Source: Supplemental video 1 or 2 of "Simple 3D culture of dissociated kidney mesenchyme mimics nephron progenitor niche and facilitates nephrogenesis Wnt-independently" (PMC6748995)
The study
The authors dissect kidney mesenchyme (nephron progenitors and stromal cells) from E11.5 mouse embryos, remove the ureteric bud, dissociate the mesenchyme into single cells, and culture these on 3D Matrigel. They test what FGF2 and WNT-pathway activation with the GSK3β inhibitor BIO do in this culture.

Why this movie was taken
It follows dissociated mesenchyme cells after plating on Matrigel in basic medium (with 10% serum and the Src inhibitor PP2) plus 50 ng/ml FGF2. One video shows FGF2 alone, the other FGF2 with a 1-hour pulse of 10 µM BIO; which condition this file shows is unsure. It appears to be transmitted light (bright field), greyscale, single panel, with no fluorescent marker. The printed clock runs from 00 h 00 min to 23 h 00 min over 47 frames, so about 30 min per frame if evenly spaced. No scale bar is visible.

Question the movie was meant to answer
How do dissociated kidney mesenchyme cells behave and arrange themselves during the first day on Matrigel?

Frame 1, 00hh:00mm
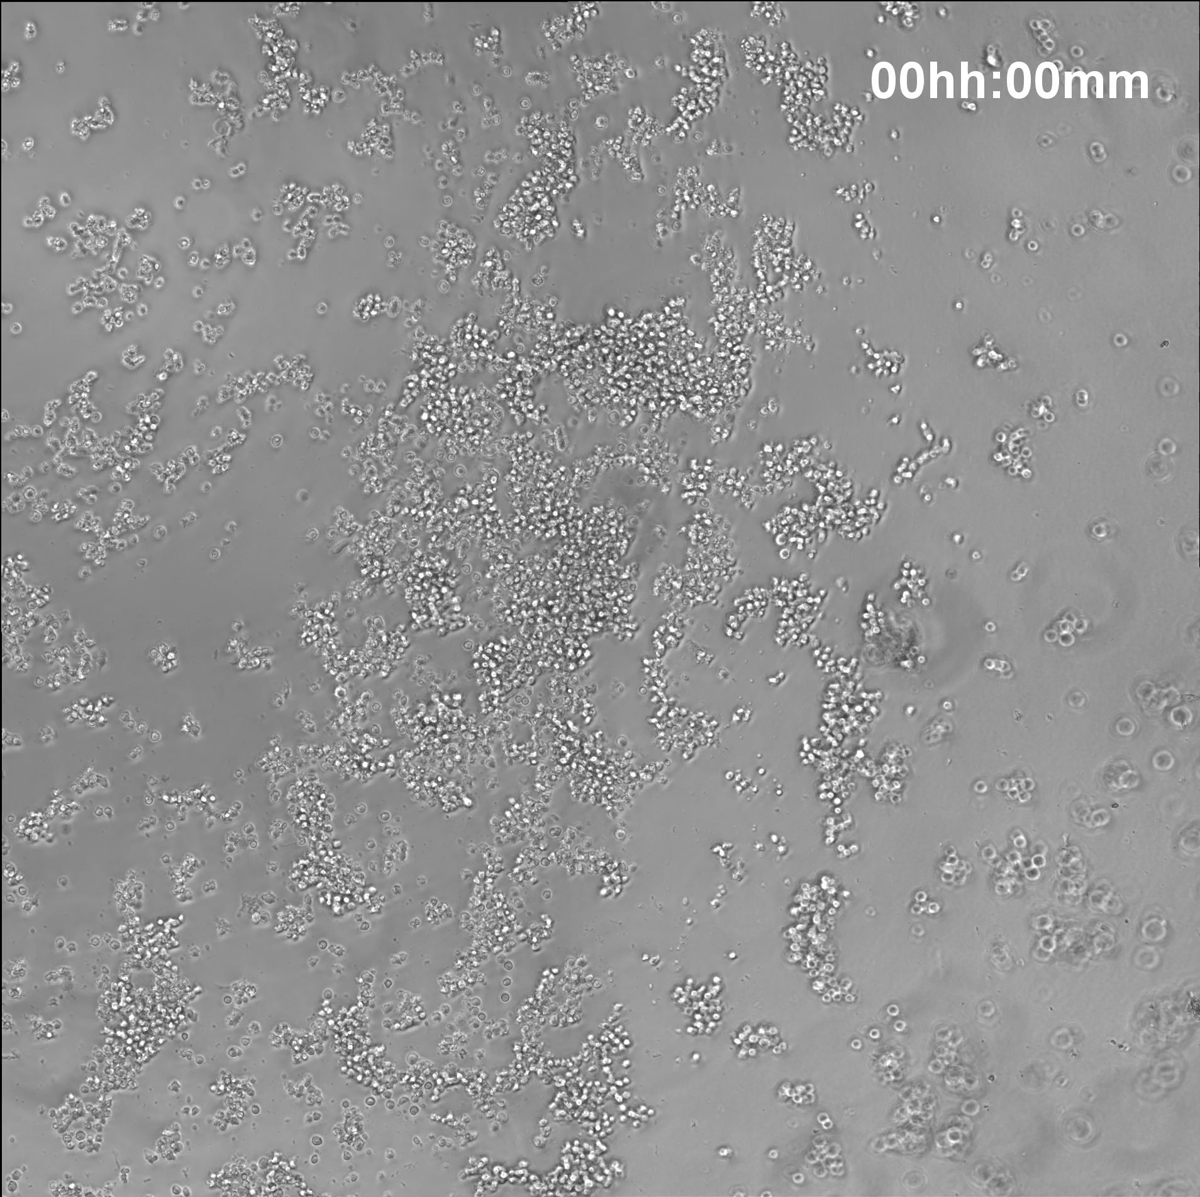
The metanephric mesenchyme at E11.5 holds nephron progenitors, which can become epithelium, and stromal cells, which become interstitium. In the embryo the ureteric bud branches into this tissue; its WNT9b, acting through β-catenin, pushes some progenitors to cluster and epithelialise, while FGFs help keep the progenitors alive and undifferentiated. Here the bud is gone and the tissue has been reduced to single cells, so position and neighbours are largely erased. Matrigel restores a laminin-rich substrate, FGF2 supplies a survival and growth signal, and a BIO pulse, if this is that condition, would briefly stabilise β-catenin. The experiment asks how much organisation the cells can rebuild themselves.

At the start the cells have settled but hardly engaged the gel: nearly all are round and refractile, and only a rare cell, such as one at an island edge, is already elongated and flat. They lie as singles, small groups and loose, ragged islands whose individual cells remain distinct, so cohesion is still weak. The large central patches probably reflect uneven seeding and early sticking rather than sorting. Some cells sit out of focus, probably because the gel surface is uneven. Without a marker, progenitors and stroma cannot be told apart. Crowded cells already have neighbours to adhere to; scattered ones would have to migrate or be pulled in.

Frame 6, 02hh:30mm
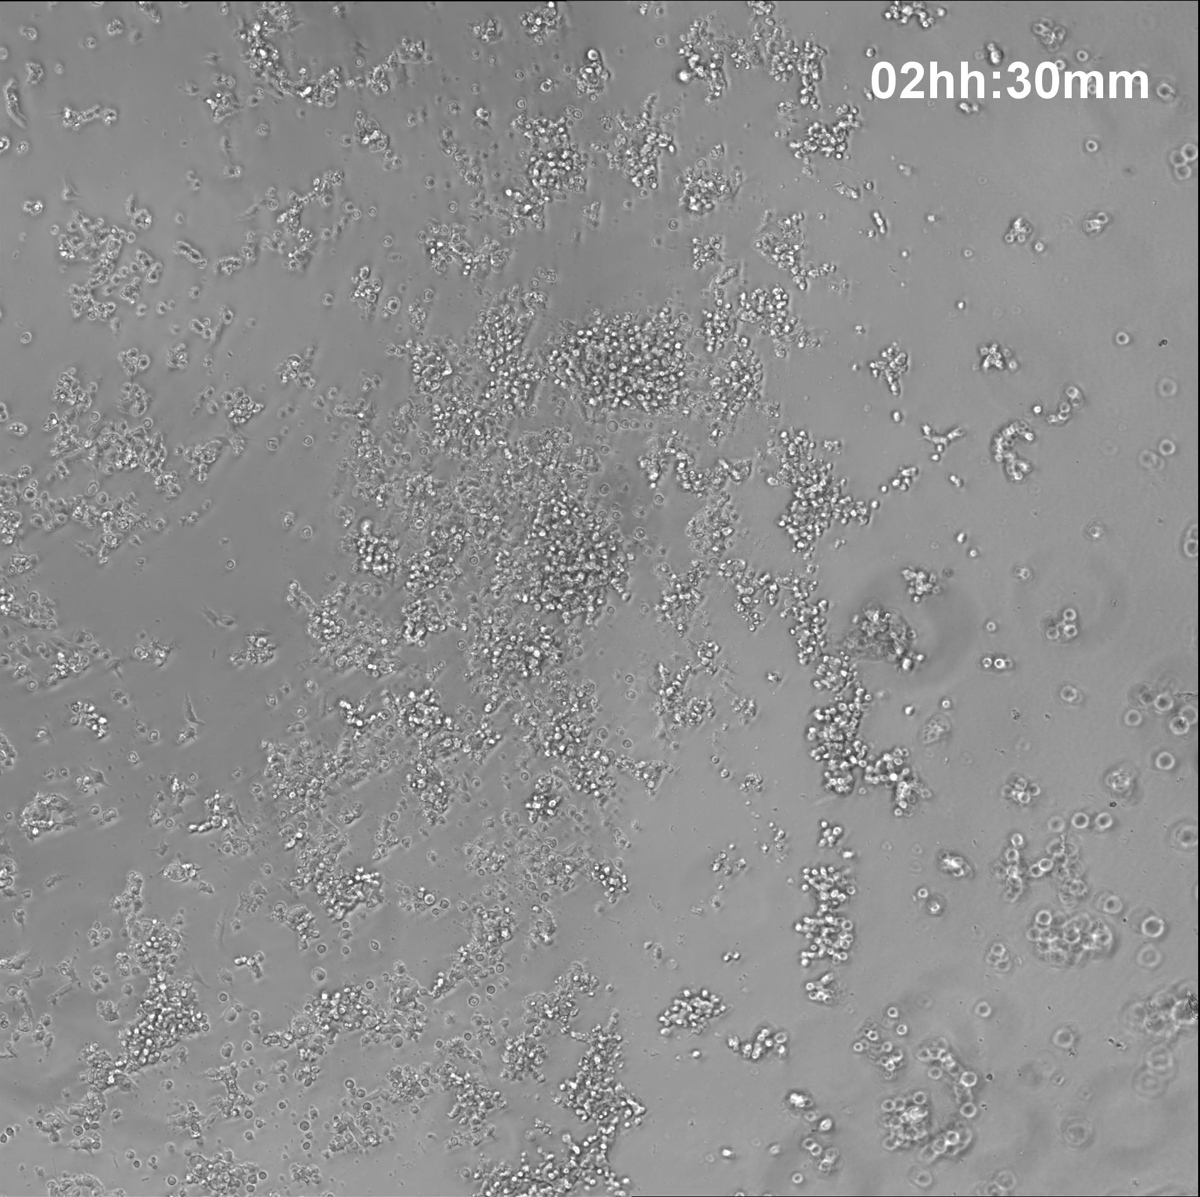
The cells are now gripping both the gel and each other, and the ragged islands are starting to pull together. From about 0.5 to 1.5 hours, some cells at island edges and in the sparse areas become spindle-like with short processes, as expected once integrins bind laminin and actin pushes out protrusions. Most cells stay round, so engagement is uneven; the early spreaders could be stroma, but unlabelled cells cannot settle that.

Meanwhile the large upper central patch draws in its ragged margins and becomes a more compact, rounded mound, and the one below it tightens too. A long strand of cells beside them separates into shorter clumps, suggesting that local pulling beats the weak links between groups. Probably cadherin contacts and cortical tension drive this; in cultured nephron progenitors, Wnt-induced aggregation needs cadherins (PMC11463967). PP2 might help, since in kidney epithelial cells with overactive Src it restores junctional E-cadherin (PMC5099905), though its effect in this mesenchyme is unknown. Individual cells remain distinct, so this is early aggregation, with no sign yet of epithelium.

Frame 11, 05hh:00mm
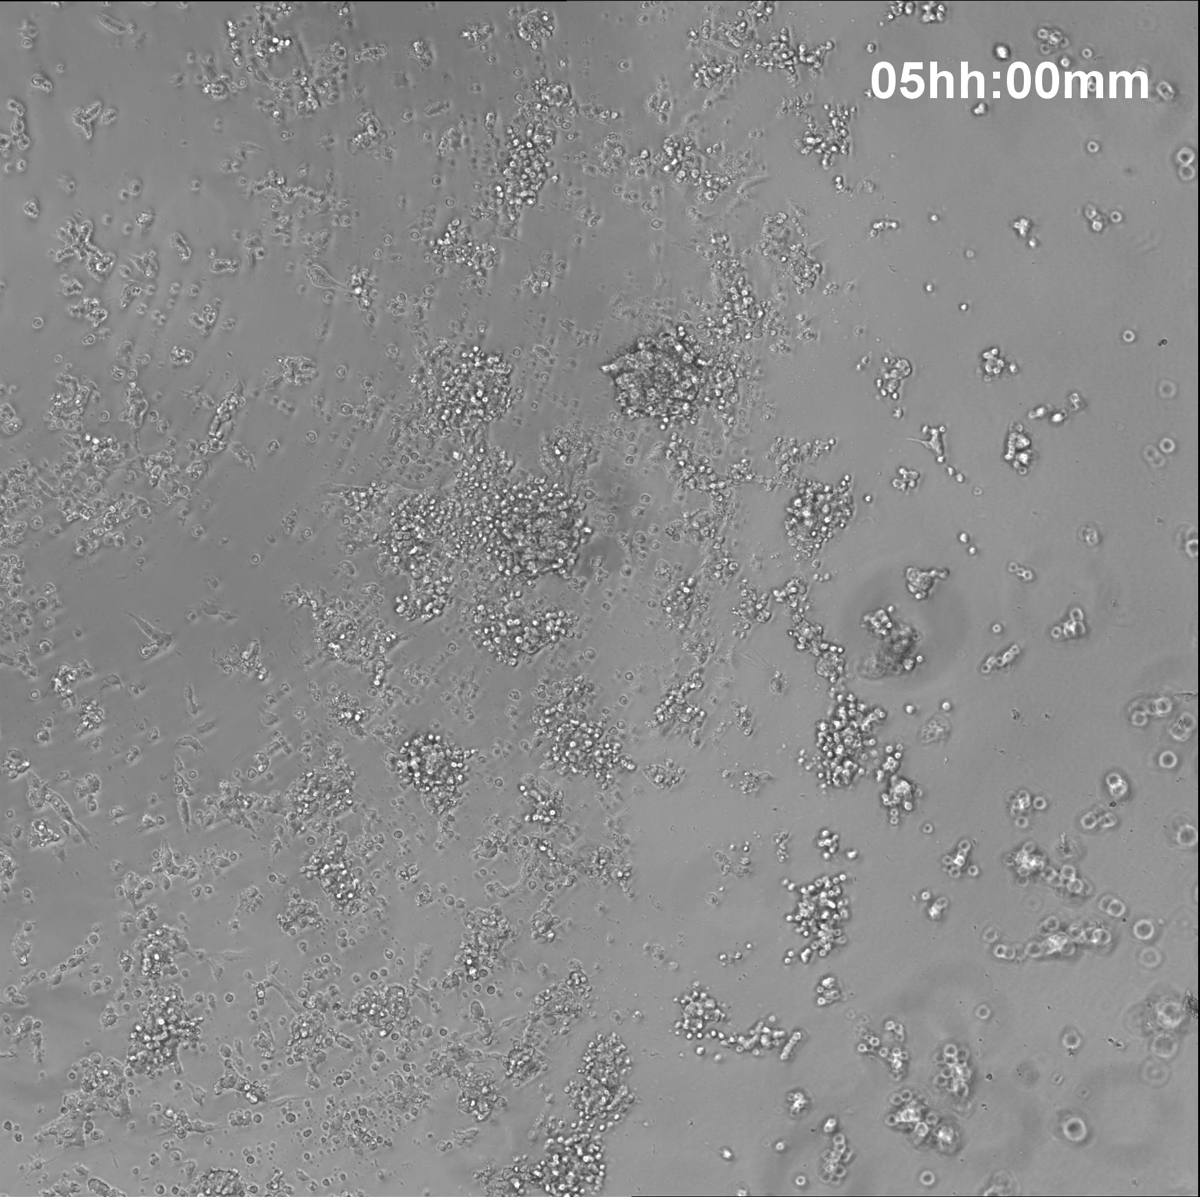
The cells are sorting their loose network into separate aggregates, each pulling in the neighbours it already touches. Over these 2.5 hours, new rounded clusters condense beside and below the two central mounds, the clumps from the broken strand tighten, and a small arc of cells in the sparse area collapses into a compact knot with a few cells left beside it. The two mounds do not fuse: the upper shifts toward cells on its outer flank while the lower moves the opposite way, into the dense field beside it. Isolated cells nearby barely move, so this is local pulling rather than drift, though gel deformation could contribute.

Cadherin adhesion and actomyosin tension probably drive this, with traction on the gel helping. The upper mound compacts furthest, and its cell outlines and refractile rims become less distinct, suggesting closer contacts and a thicker pile. Elsewhere cells remain distinct, and some between clusters become longer spindles, perhaps stroma. No lumen or epithelial border is visible, so this does not yet distinguish FGF2 alone from the BIO pulse.

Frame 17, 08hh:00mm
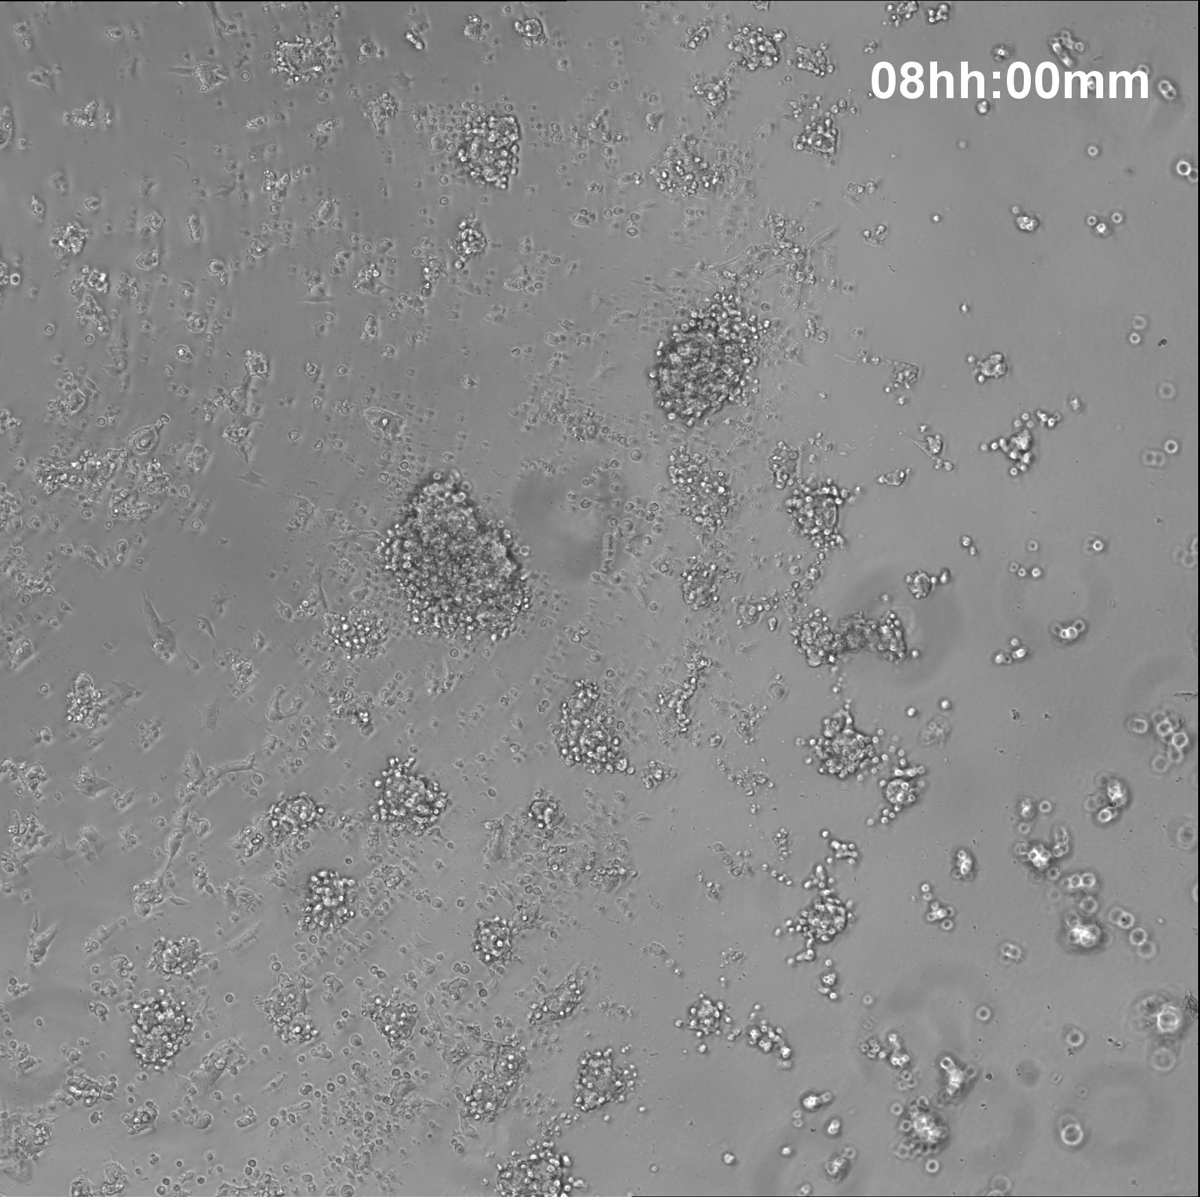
The aggregates have moved from gathering loose cells to fusing with each other. The lower mound joins the clusters above, beside and below it: those beside and below are already continuous with it by about 06:00 to 06:30, the one above touches it across a deep notch by 06:30, and by 08:00 all form one thick, nearly continuous mass, still oblong. This merging and smoothing resembles a viscous tissue minimising its free surface, probably through cadherin contacts and cortical actomyosin tension. The pace favours rearrangement of existing cells over proliferation.

The upper mound meanwhile reels in the neighbouring string of cells on its outer flank, becoming an oval with a looser tail. In the sparser region, a thick clump and a neighbouring cluster become joined by a bridge of cells. Smaller clusters mostly round up where they are, and many singles remain behind in the cleared ground, so contact or proximity limits recruitment; some stragglers may be poorly adhesive or dying. Spindle cells persist outside. No lumen or epithelial border is evident, so compaction alone does not show epithelial differentiation.

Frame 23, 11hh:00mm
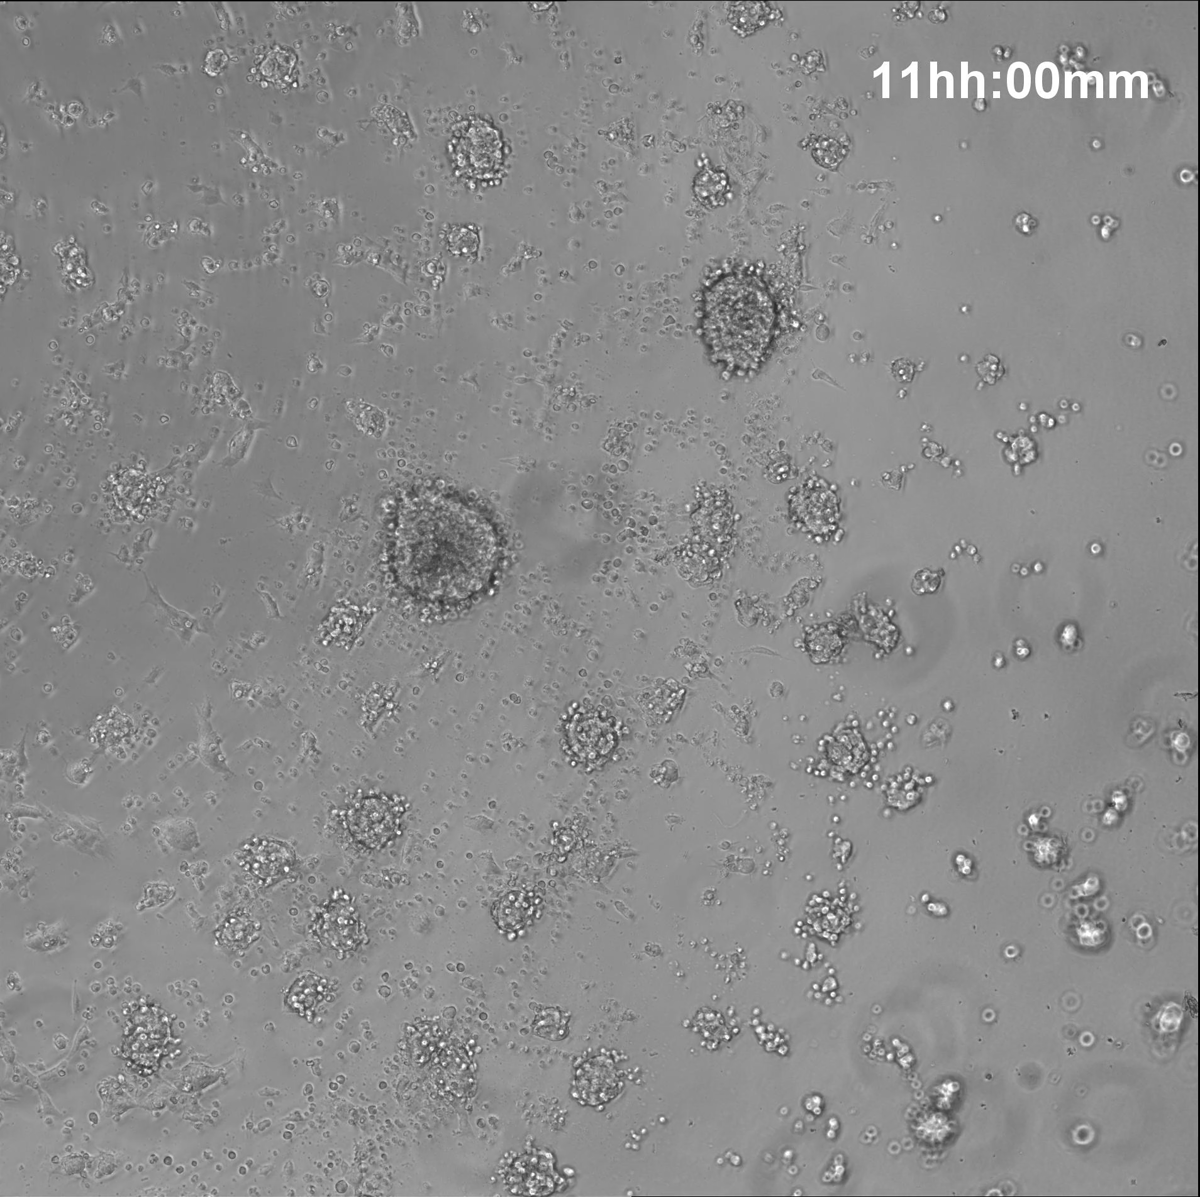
The aggregates now behave like cohesive tissue: the large mass rounds up and its cells segregate into a tight core and a loose outer fringe. It is still oblong at 08:00, loses its projecting end by about 09:30, and is nearly circular by 10:00, then changes little. Its footprint shrinks while its centre darkens, suggesting cells are piling into a thicker dome. The upper mound absorbs its looser tail into a smooth oval and keeps moving toward that flank.

Around both, round, refractile cells sit outside a sharp inner boundary. Differential adhesion or tension would leave less cohesive cells outside; they could be stroma, dying cells or late joiners. The boundary could mark a compacted surface layer, but polarity or a lumen is not demonstrated.

Smaller clusters follow the same course: two neighbours below the upper mound join into an elongated aggregate, and others round up alone. The bridged pair in the sparse region stays two-lobed, so contact does not guarantee rapid fusion.

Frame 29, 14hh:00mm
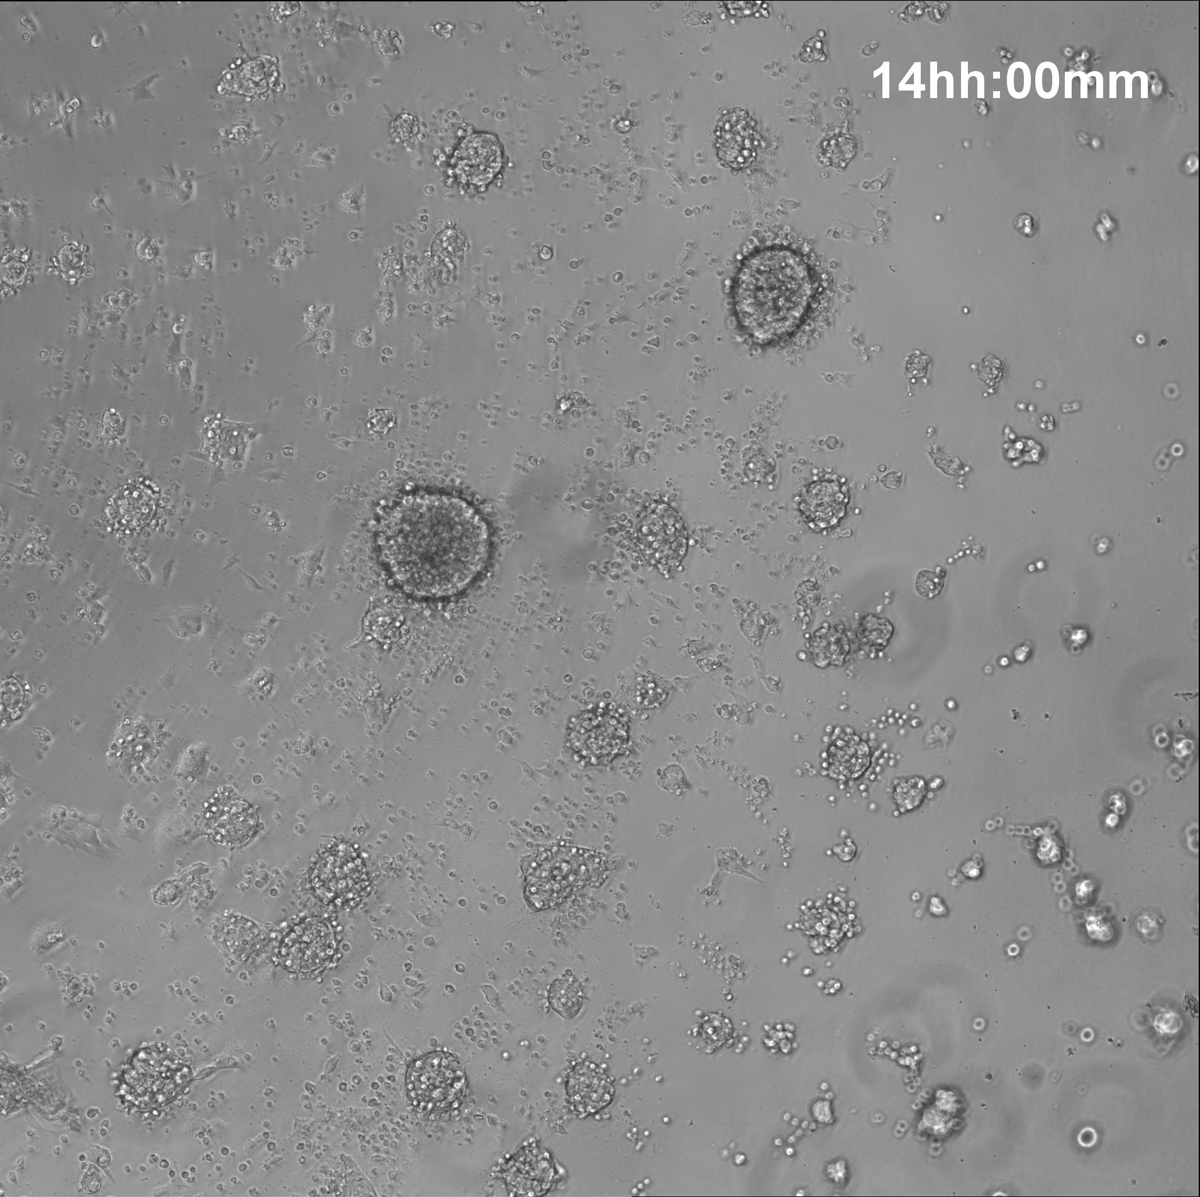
The largest mass now holds its round shape, the upper mound is still working toward one, and smaller aggregates repeat the fusion sequence on a lesser scale. The upper mound pulls in a tapered end, passing through a teardrop at about 12:30 and becoming nearly round by 13:30, as expected if cortical tension and adhesion smooth a cohesive surface; by 14:00 a blunt end is drawn out again, so something still pulls on it, probably an attachment to the gel. Both mounds now have a sharper, more continuous boundary. A compacted surface layer fits, though a steeper edge would refract light similarly; neither shows a clear lumen. The refractile fringe outside persists, so those cells have not been incorporated.

Below, two neighbouring clusters merge by about 12:30 and a third is touching the product by 14:00. That third cluster had touched another neighbour around 12:30 and parted from it by 13:00, so contact does not always lead to fusion. Another pair joins into a wedge with a drawn-out end, so rounding lags behind contact. The elongated aggregate beside the largest mass rounds and shifts toward it, and a small cluster on another flank reaches its fringe. Traction transmitted through the gel could bring them closer, as could migration. The bridged pair tightens but remains two-lobed.

